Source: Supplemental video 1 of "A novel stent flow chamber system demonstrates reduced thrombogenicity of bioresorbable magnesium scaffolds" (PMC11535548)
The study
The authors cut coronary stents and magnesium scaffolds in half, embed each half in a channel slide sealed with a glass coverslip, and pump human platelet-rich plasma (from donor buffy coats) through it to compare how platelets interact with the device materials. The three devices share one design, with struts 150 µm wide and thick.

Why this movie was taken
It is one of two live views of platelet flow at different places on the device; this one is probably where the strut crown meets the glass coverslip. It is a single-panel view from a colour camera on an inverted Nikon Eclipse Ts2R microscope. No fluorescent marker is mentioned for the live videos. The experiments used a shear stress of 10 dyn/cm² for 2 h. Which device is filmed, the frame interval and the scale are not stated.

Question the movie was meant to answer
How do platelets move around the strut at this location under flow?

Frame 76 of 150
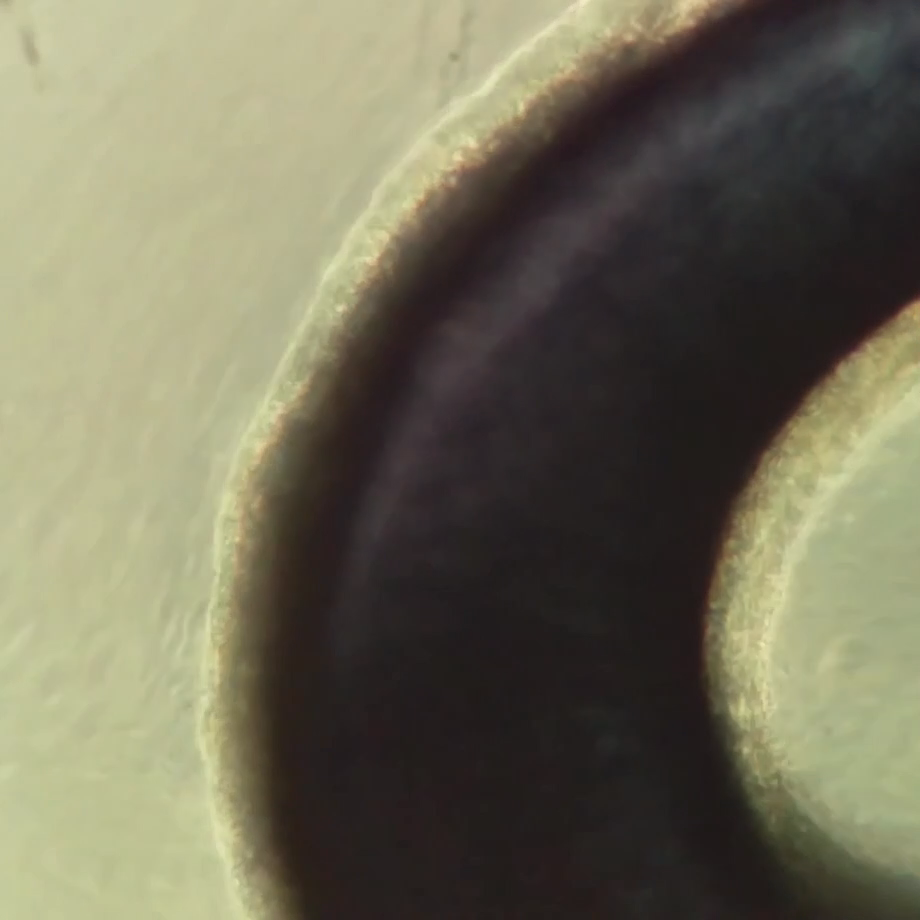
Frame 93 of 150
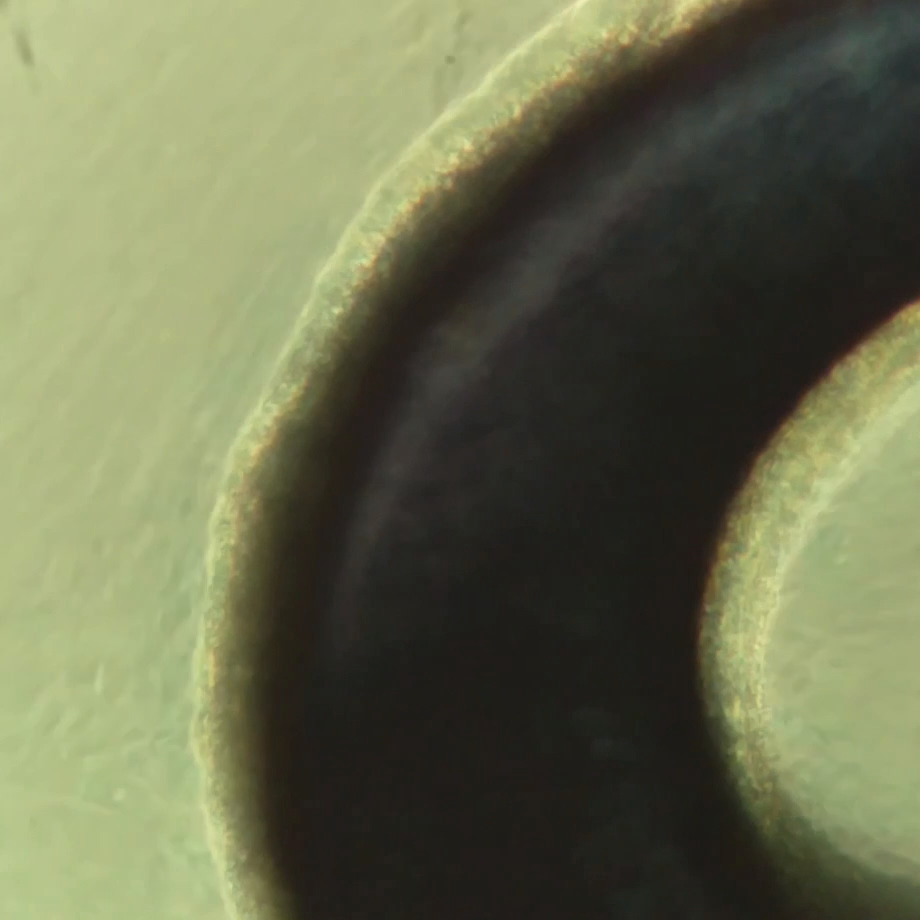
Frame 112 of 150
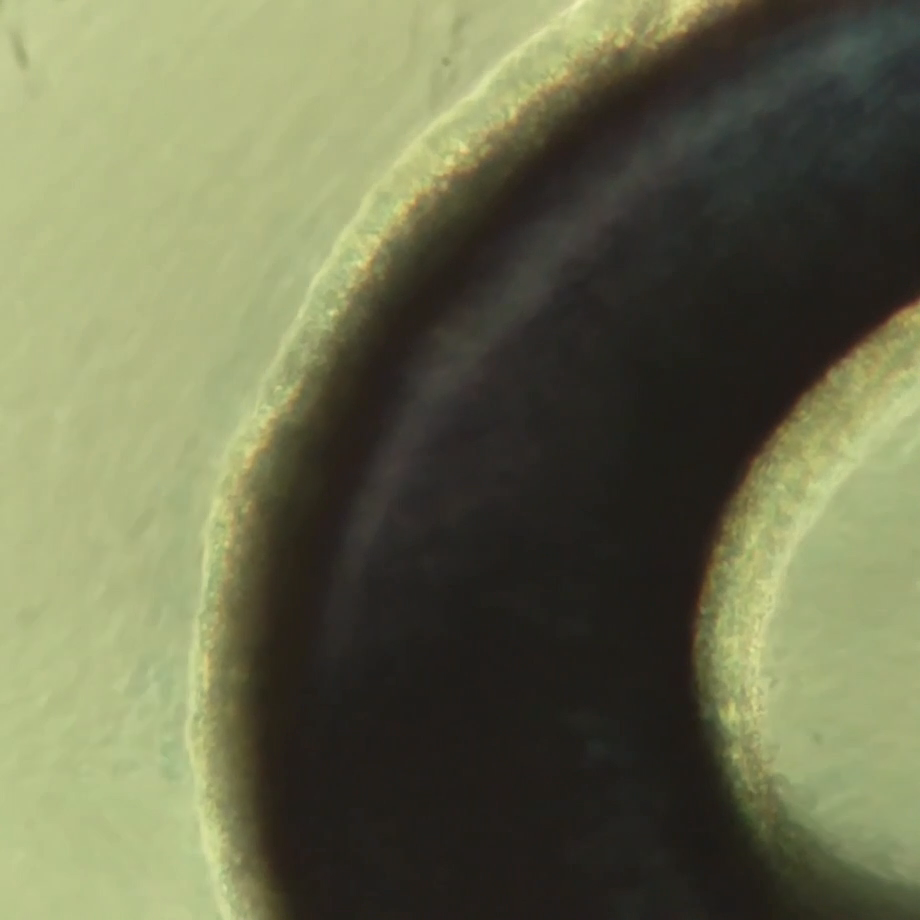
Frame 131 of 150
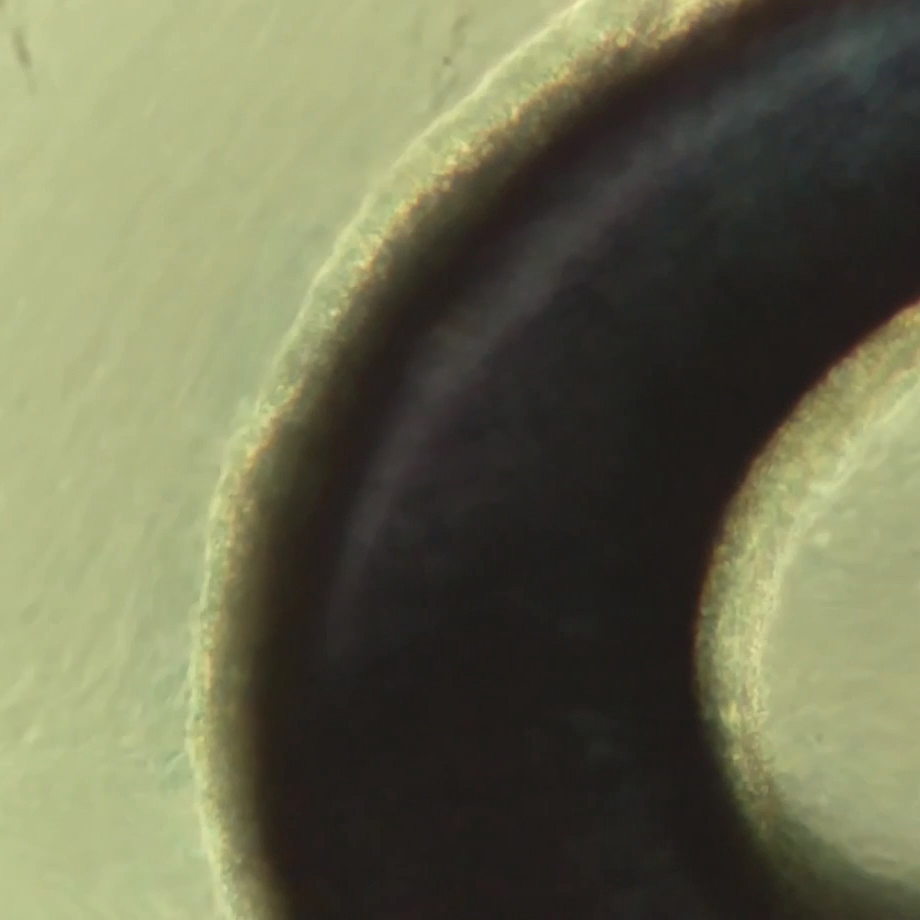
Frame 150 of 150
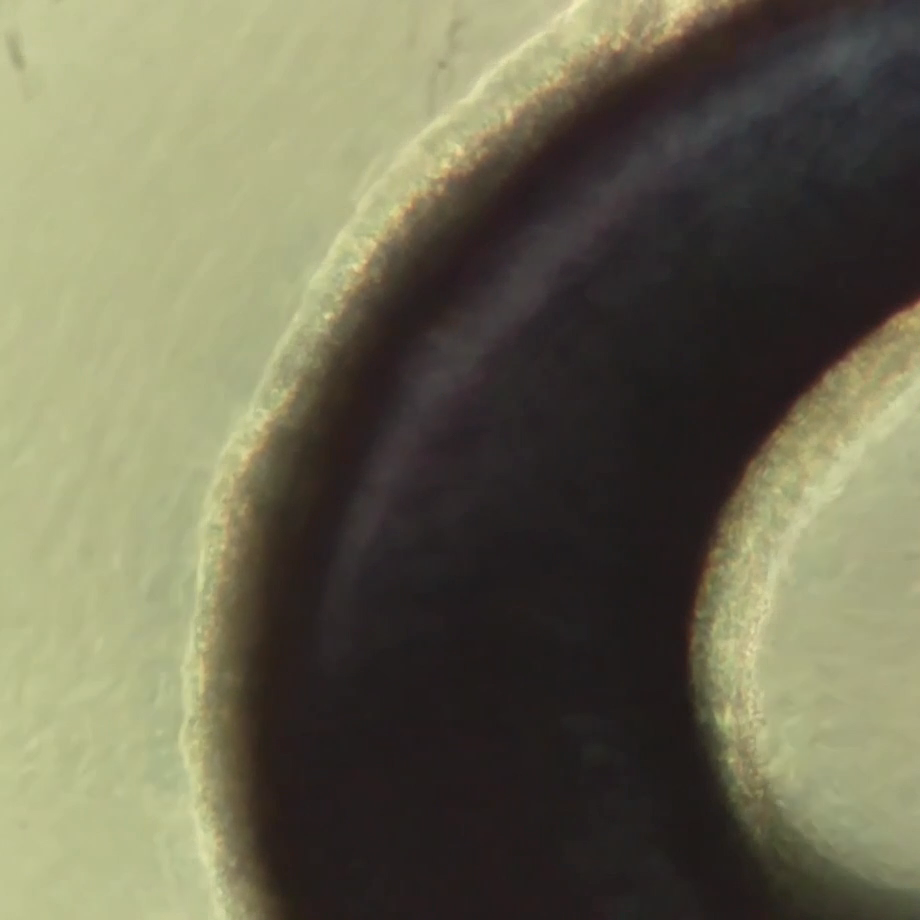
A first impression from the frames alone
Single-frame loss of streaking reveals many separate platelet-sized bodies. Seen: in frame 120 streaks give way to compact bodies on both sides, with about 17 dark bodies distinct at once in the recess. Image tone and the grain of the strut rim look unchanged, and the bodies are absent in the next sampled frame (124). Inference: plasma probably slowed for an instant, so motion blur shortened. The unchanged rim weakens a focus jump but does not exclude one. A brief pump stop or valve switch would lengthen platelet contact with the device, and nothing visibly stayed. The frame is also a natural snapshot for estimating how many platelets lie near focus and how they are oriented.

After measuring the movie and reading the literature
Flow past stent briefly stalls, then restarts
Once in each of the paper's two live films, plasma flowing past the stent slows sharply for about one or two frames, so single platelet-sized bodies become visible, and then restarts from a slightly different direction; a valve switch in the recirculating pump is the likeliest but untested cause.

The first reader saw streaks become separate platelet-sized bodies in one frame and guessed that the plasma had slowed. The observation holds and the slowing is well supported. What caused it cannot be tested here: no pump log, frame interval or camera record is available.

At frame 120, compact dark bodies in the recess rise to 21 from a median of 3, and 120 ranks first in 3 of 3 fluid regions over the whole movie. Brightness is flat and static marks do not jump. Streaks then return turned by 24° and 15° before recovering at 123. Turning of every tile together is rare: frames 58 and 120-122 of 150.

The other movie, captioned laminar-like, shows the same sequence once, at frames 107-109 of 171. There one dark body could be followed: 64 and 60 px per frame, then 12 and 21, then 66-76, with the first slow step reversed in x. Loose automatic linking gave many chance matches, so a stricter pattern was searched: it occurs at 1 of 163 possible starts, at this event, and never in 20 shuffled runs at each of three thresholds. This is one body in one movie; bulk speed could not be measured, and the main-movie body has uncertain links.

Some measurements speak against. Earlier frames with brightness swings reach similar contrast and recess counts. Frame 28 has a lower streak ratio than 120. Fixed grain on two rim areas sharpens by 3-4% at 120 and on two areas softens by 12-14% at 121, so a small focus shift or flex may accompany the main event. The other movie's rim does not change, and the moving texture rises much more on two areas. Focus or exposure alone would not turn streaks or slow a tracked body.

A partial match at 57-58 (turn without upper-left rounding) lies 63 frames before 120, but no period is shown.

The likeliest cause is a pump switch. The source recirculated platelets with an ibidi pump; in the same pump and slide type, two valves switch together as medium passes between reservoirs. The nearest paper, PMC9416133, describes switching spikes and the risk of backflow in another pressure-driven system. A bubble, touched tube or pressure correction remains possible.

The source text read, both figures and the captions do not mention it. It is an unreported but ordinary kind of pump disturbance. No link to adhesion or clotting was measured.

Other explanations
Shorter exposure or camera glitch (about 4%): would round the bodies, but brightness is flat, and it would not turn streaks or cut a tracked body's steps from 60 to 12 and 21 px. An irregular frame time could shrink steps but not reverse x or turn streaks.

Focus jump (about 5%): the first reader's refuting test was run and is partly against us: fixed grain sharpens by 3-4% on two rim areas at 120 (about +3 and +2 SD), not on the other two, and softens by about 12-14% on two areas at 121. In the other movie the rim does not change (0.999 vs 0.997±0.012). Moving texture rises far more (outer rim residual 1.41 vs 1.08±0.08; outer edge 2.02 vs 1.54±0.13; no rise on inner rim or strut). A control blur of 1.5 px was detected (slope 0.924). A small flex or focus shift may accompany the stall in the main movie, but does not explain it.

Video-compression effect (about 1%): the new texture lies mainly in fluid.

Other causes of real slowing (about 20%): bubble or clot passing, tubing touched, pump pressure correction. Not separable without a log.

Local instability at the crown: disfavoured, since both sides change together and the strut-length movie shows it as well.

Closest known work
Nearest: PMC9416133 (opened by keyword). Pressure-driven recirculating perfusion for organ chips; warns that valve-based recirculation needs synchronisation to prevent backflow and pressure surges, records a flow spike at switching and films beads during it (minimal disruption). Same kind of event; different pump and circuit, no stent, no platelets.

PMC12854039 (opened by keyword): ibidi pump with µ-Slide I Luer 0.8; two valves switched simultaneously. Same apparatus type; no stall in the passages read.

PMC12466968 (opened by keyword): ibidi protocol with pinch valves; no stall in the passages read.

PMC12041065 (opened by keyword): pneumatic pump for stent blood testing; no stall in the passages read.

PMC11535548: source, opened; not reported.

Left as new: only that such a stall is visible, once per movie, in this stent chamber, including the movie captioned laminar-like.

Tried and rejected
- Tile cross-correlation for bulk velocity: peaks of 0.07-0.24 and erratic vectors even in ordinary frames; unusable.
- Loose blind linking (two slow steps between single normal steps): hits at 29 start frames at threshold 3.0 and 10 at 3.5, so it cannot single out the event. Replaced by the longer pattern with a shuffled control.
- A regular switching period: main 57-58 and 120 are 63 frames apart, but the other movie has one clear event in 171 frames; rejected as unproven.
- High-contrast frames 18-21, 41-42, 65 and 72 coincide with brightness swings and lack the turn in every tile; not counted.
- Other-movie frame 168 has higher contrast and more round bodies (13) than frame 107 (8) in the upper-left region, but no turn; not counted. Near the strut 107 ranks first, 11 vs median 1.
- Eight searches on pump switching, recirculation and flow stops returned no title or abstract describing this stall in the ibidi system; full texts were mostly not read.

